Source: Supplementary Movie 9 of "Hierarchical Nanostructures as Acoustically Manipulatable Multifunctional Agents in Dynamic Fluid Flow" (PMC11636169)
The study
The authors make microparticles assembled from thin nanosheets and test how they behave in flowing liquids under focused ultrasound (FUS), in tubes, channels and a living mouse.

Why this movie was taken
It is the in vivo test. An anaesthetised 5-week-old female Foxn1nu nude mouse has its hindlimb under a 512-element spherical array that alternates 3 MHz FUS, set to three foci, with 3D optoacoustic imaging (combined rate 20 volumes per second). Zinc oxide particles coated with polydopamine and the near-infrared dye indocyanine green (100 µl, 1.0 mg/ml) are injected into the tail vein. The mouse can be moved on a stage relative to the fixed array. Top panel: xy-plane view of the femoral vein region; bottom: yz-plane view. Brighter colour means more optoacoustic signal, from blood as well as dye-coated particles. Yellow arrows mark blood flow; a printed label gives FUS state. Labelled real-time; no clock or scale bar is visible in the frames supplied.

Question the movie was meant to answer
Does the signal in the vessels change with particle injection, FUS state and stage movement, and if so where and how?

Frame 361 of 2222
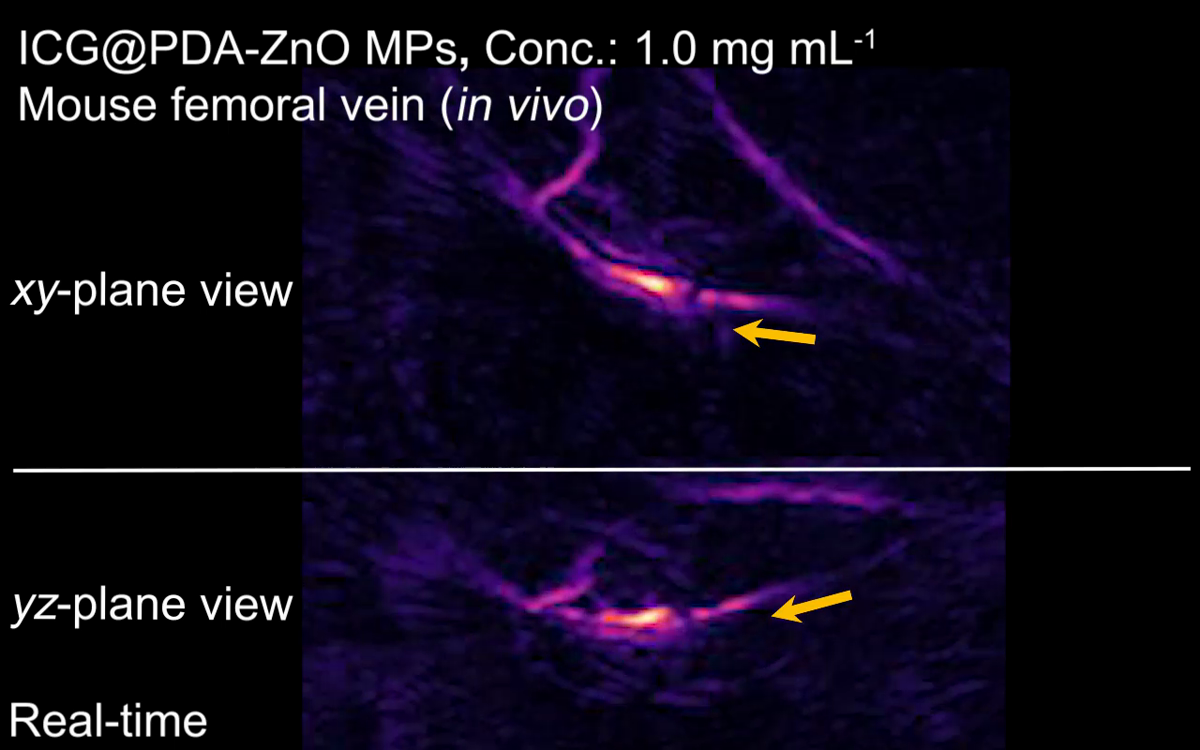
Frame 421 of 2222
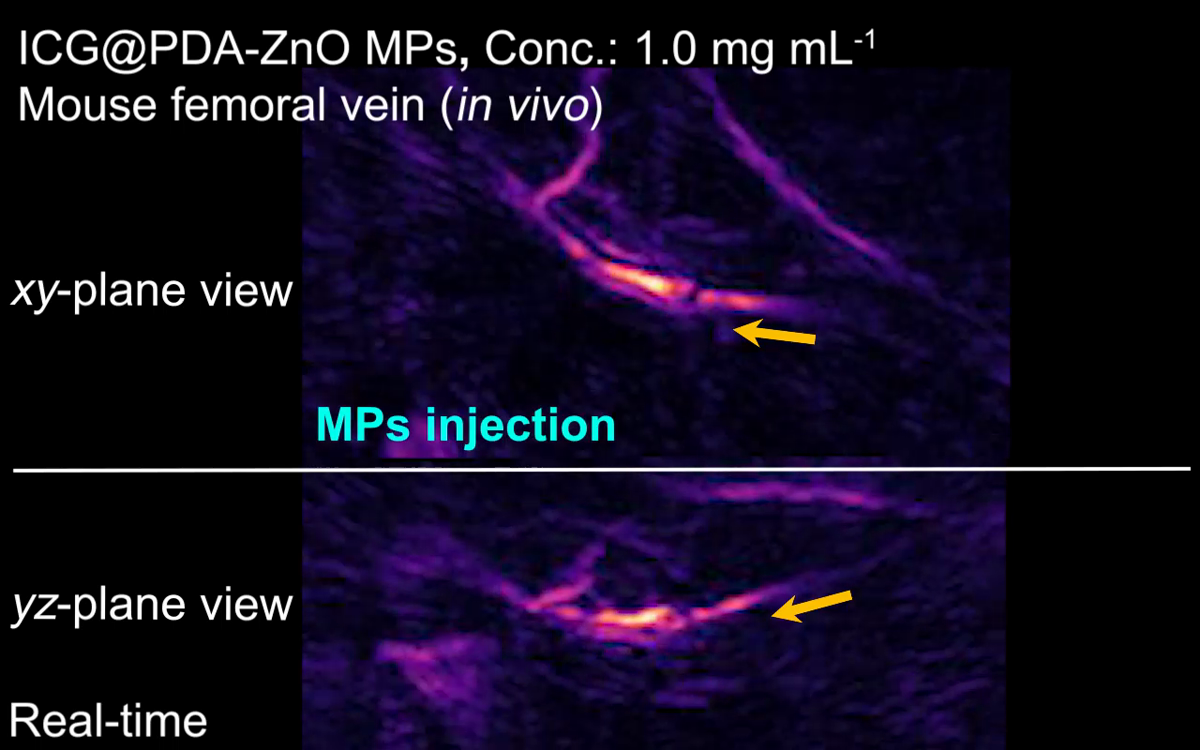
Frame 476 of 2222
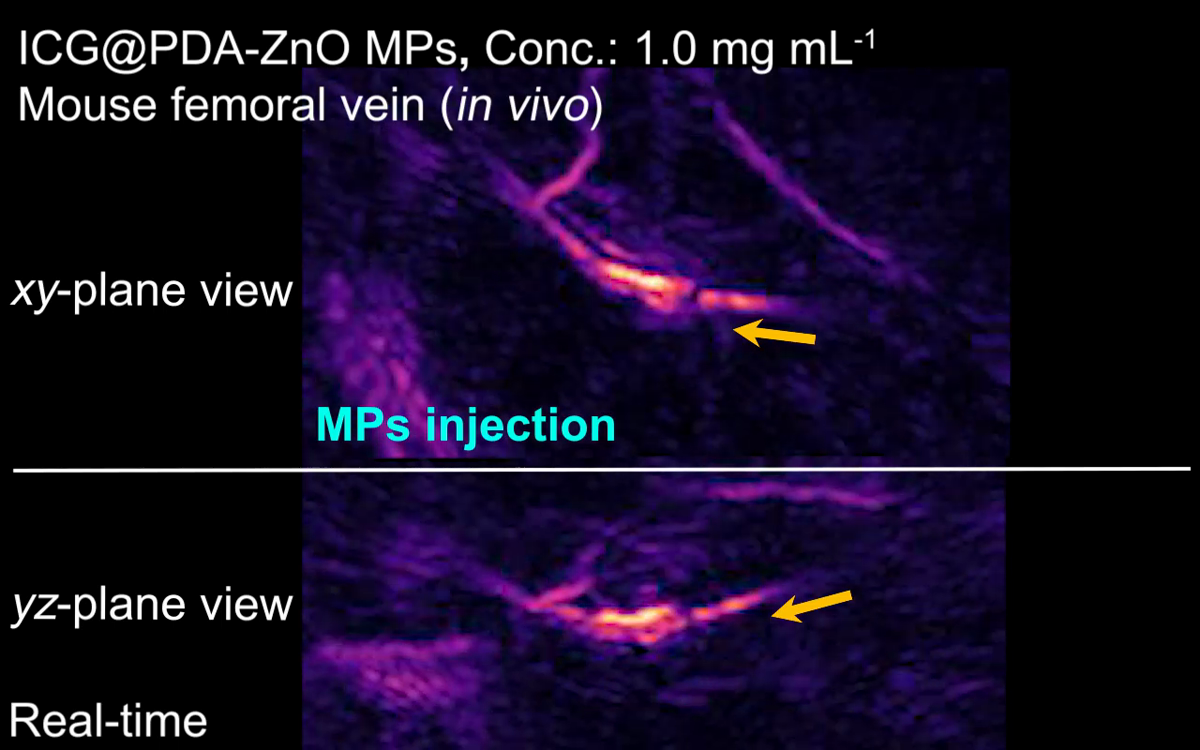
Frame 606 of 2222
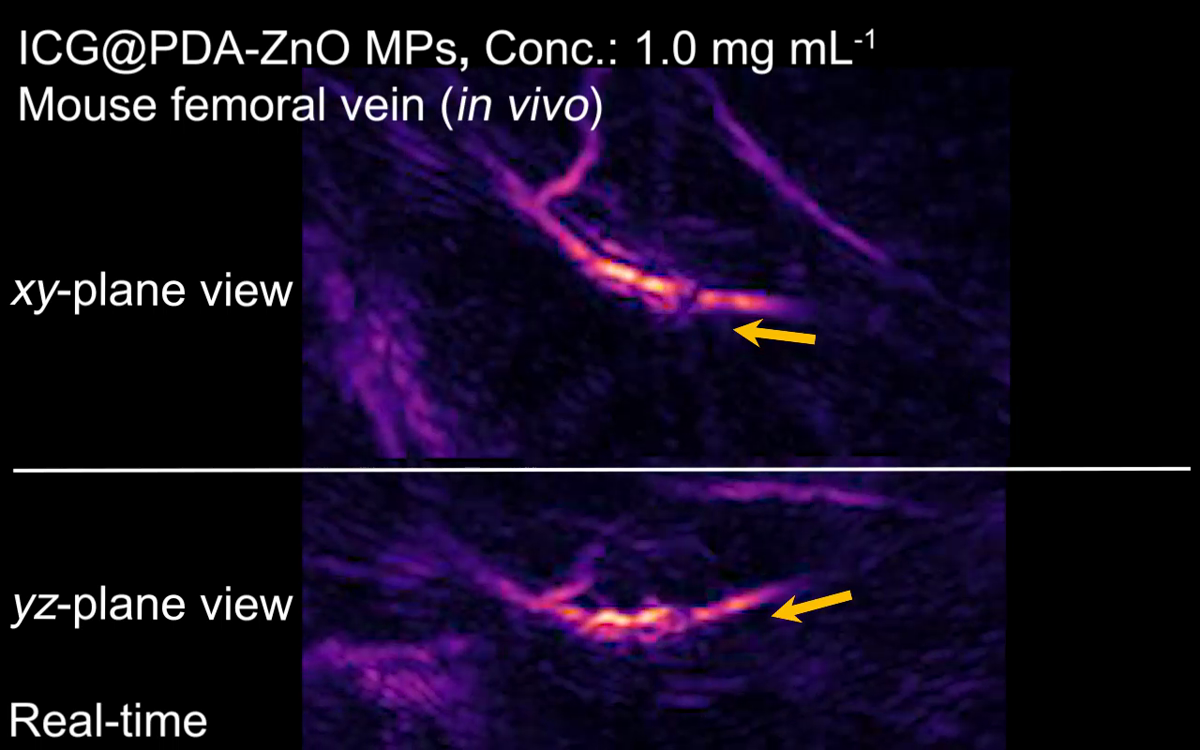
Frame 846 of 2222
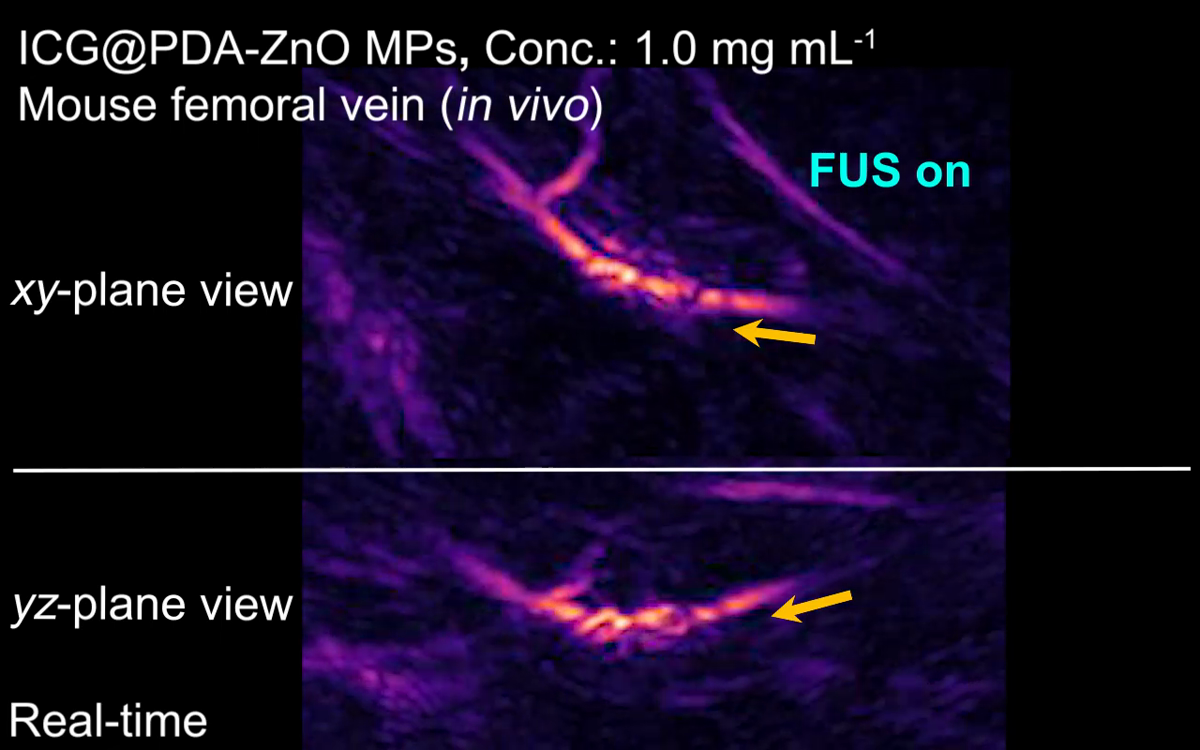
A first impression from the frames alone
Point-and-ring flashes and ring-like lumps recur at nearly the same place in the field before injection and after ultrasound is labelled off. Frames: a rounded, partly ringed lump sits at the end of the bright stretch by 254-318, similar lumps recur at 476 and 606, and a very bright point with concentric rings appears at 2094, with a weaker ring at 2157. By eye these stay close to one position in the field, although the limb has moved. In xy the 2094 point lies at or outside the vein edge. Inference: a spherical array can refocus a signal common to all elements (electrical pickup, light on the array, residual ultrasound) to its geometric centre as a ringed point, so this may be an array-fixed artefact rather than a passing particle cluster. If so, it lies within the stretch where trapping is judged and could distort beads and gap there. A bubble or strong absorber in the focal zone remains possible.

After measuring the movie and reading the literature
Fixed flashing spot is probably an imaging artefact
In this movie a ringed bright spot flashes at one fixed place on the midline of the scanner's view, about equally often with ultrasound on or off and without following the leg when it is moved, so it most likely comes from the scanner and is not a cluster of particles in the vein.

Not tested: the raw channels, and a recording without animal or laser, do not exist in public, so the physical cause is inferred. One prediction of the common-signal account, wider and dimmer halos at larger depth offset, was not found in 39 events. Movie 8 is mixed. The following concerns Movie 9, one animal.

The first reader saw a bright ringed point beside the mouse femoral vein and suspected the scanner. After turning colour back into intensity and subtracting neighbouring frames, a small disc at (655,303) flashes in 39 of 516 kept frames; eight control discs do so 0 to 3 times. Because a fixed disc favours its own site, I also let the search choose the brightest new point anywhere in the unmasked xy panel. The strongest 24 flashes all lie within 12 px of that site; at a lower threshold it is 41 of 65, the rest being scattered mostly along the vein.

Particles or blood should move with flow or limb and should depend on injection and ultrasound. The limb image shifts by about 10 to 26 px, depending on region. After that, 11 of 25 free-search peaks are within 6 px of the old site and none at the shifted one. Flashes occur before injection in 6 of 64 frames, with FUS on in 22 of 283 and not on in 17 of 233 (p=0.87). Few last two kept frames.

The reader's wider list is weaker: 2093 is strong, while 317, 477 and 605 are modest and 253 and 2157 not above background. The observation is therefore partly confirmed; the field-fixed reading is supported.

A signal reaching all elements of a spherical array together would be rebuilt at its centre. A simulation with the published geometry gives a point, axial shifts and rings, so the cause is sufficient. A bubble or absorber fixed to the array or water container remains the main rival (about 12%).

In Movie 8 flashing also sits at panel centre, but on the vein beside a focus, and 0 of 72 FUS-off frames flash strongly. Fig. S27a shows a ringed point on the field midline without comment; Figs 5d, S25, S26 and S28 show none. Nearest known is noise shared across channels in linear arrays (PMC5231316).

The spot is not one of the labelled traps. It could add a false bead near them, and in 2093 it coincides with a vein at 0.75 of its usual brightness, though this is not general. It is a caution about reading these frames, not a new phenomenon.

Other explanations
1) Passing or trapped particle cluster, about 3%. Against: 6 of 64 pre-injection frames, no FUS dependence, no limb shift. For: Movie 8 flashes appear mainly with FUS on.
2) Absorber or bubble fixed in the limb, about 3%. Against: 0 peaks at the limb-shifted site after the move. For: a single limb move, of modest size.
3) Absorber or bubble fixed to the array, water container or light path, about 12%. Field-fixed as seen; Fig. S26 shows a water-filled container and gel, so it is physically possible. Against: single-frame flashing and depth scatter. The failed halo test leaves it open.
4) Residual or transmitted ultrasound, about 5% in Movie 9 (7 of 120 frames before FUS on and 10 of 113 after off speak against); more likely in Movie 8.
5) Blood pulsation or other weak vein change: explains many of the sub-40 changes elsewhere on the vein, not the strongest 24; about 4% for the site itself.
6) Compression, splice or annotation: <1%; seen in both projections at about the same x.

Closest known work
PMC5231316 (opened) is nearest: laser-induced noise recorded in parallel and alike on many elements contaminates photoacoustic images and is removed as the first singular-value component. Same: noise common to channels. Differs: linear arrays, giving bands and not a point.
PMC9147354 (opened): electromagnetic interference as a noise class in photoacoustic endoscopy; different geometry.
PMC12955934 (opened at passages): similar 512-element 40 mm array with FUS and particles; no central spot in the passages.
PMC13500822 (opened at passages): artefacts from partial angular coverage, a different cause.
Seven literature searches plus a check gave no paper describing the central flash; titles and abstracts only. What is left: its documentation in these data, not a new principle.

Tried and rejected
Global frame difference: among flash frames, only 2093/2097 stood out strongly. Flashes generally dim the vein: rejected as a rule; event median 0.99, r=-0.19, although 2093 is 0.75, 189 0.87 and 241 0.86; some strong events show no drop (237 and 1285, 1.04). Frames 253 and 2157 as strong events: rejected. Labelled traps are the artefact: rejected; tick tips are near x 594, 626, 709 (frame 953) and 625, 673, 709 (frame 1521), not 655. FUS dependence in Movie 9: none found. Timing-jitter halo relation: not found. My earlier draft leaned on windowed centroids, which favour a fixed position; replaced by the free search.

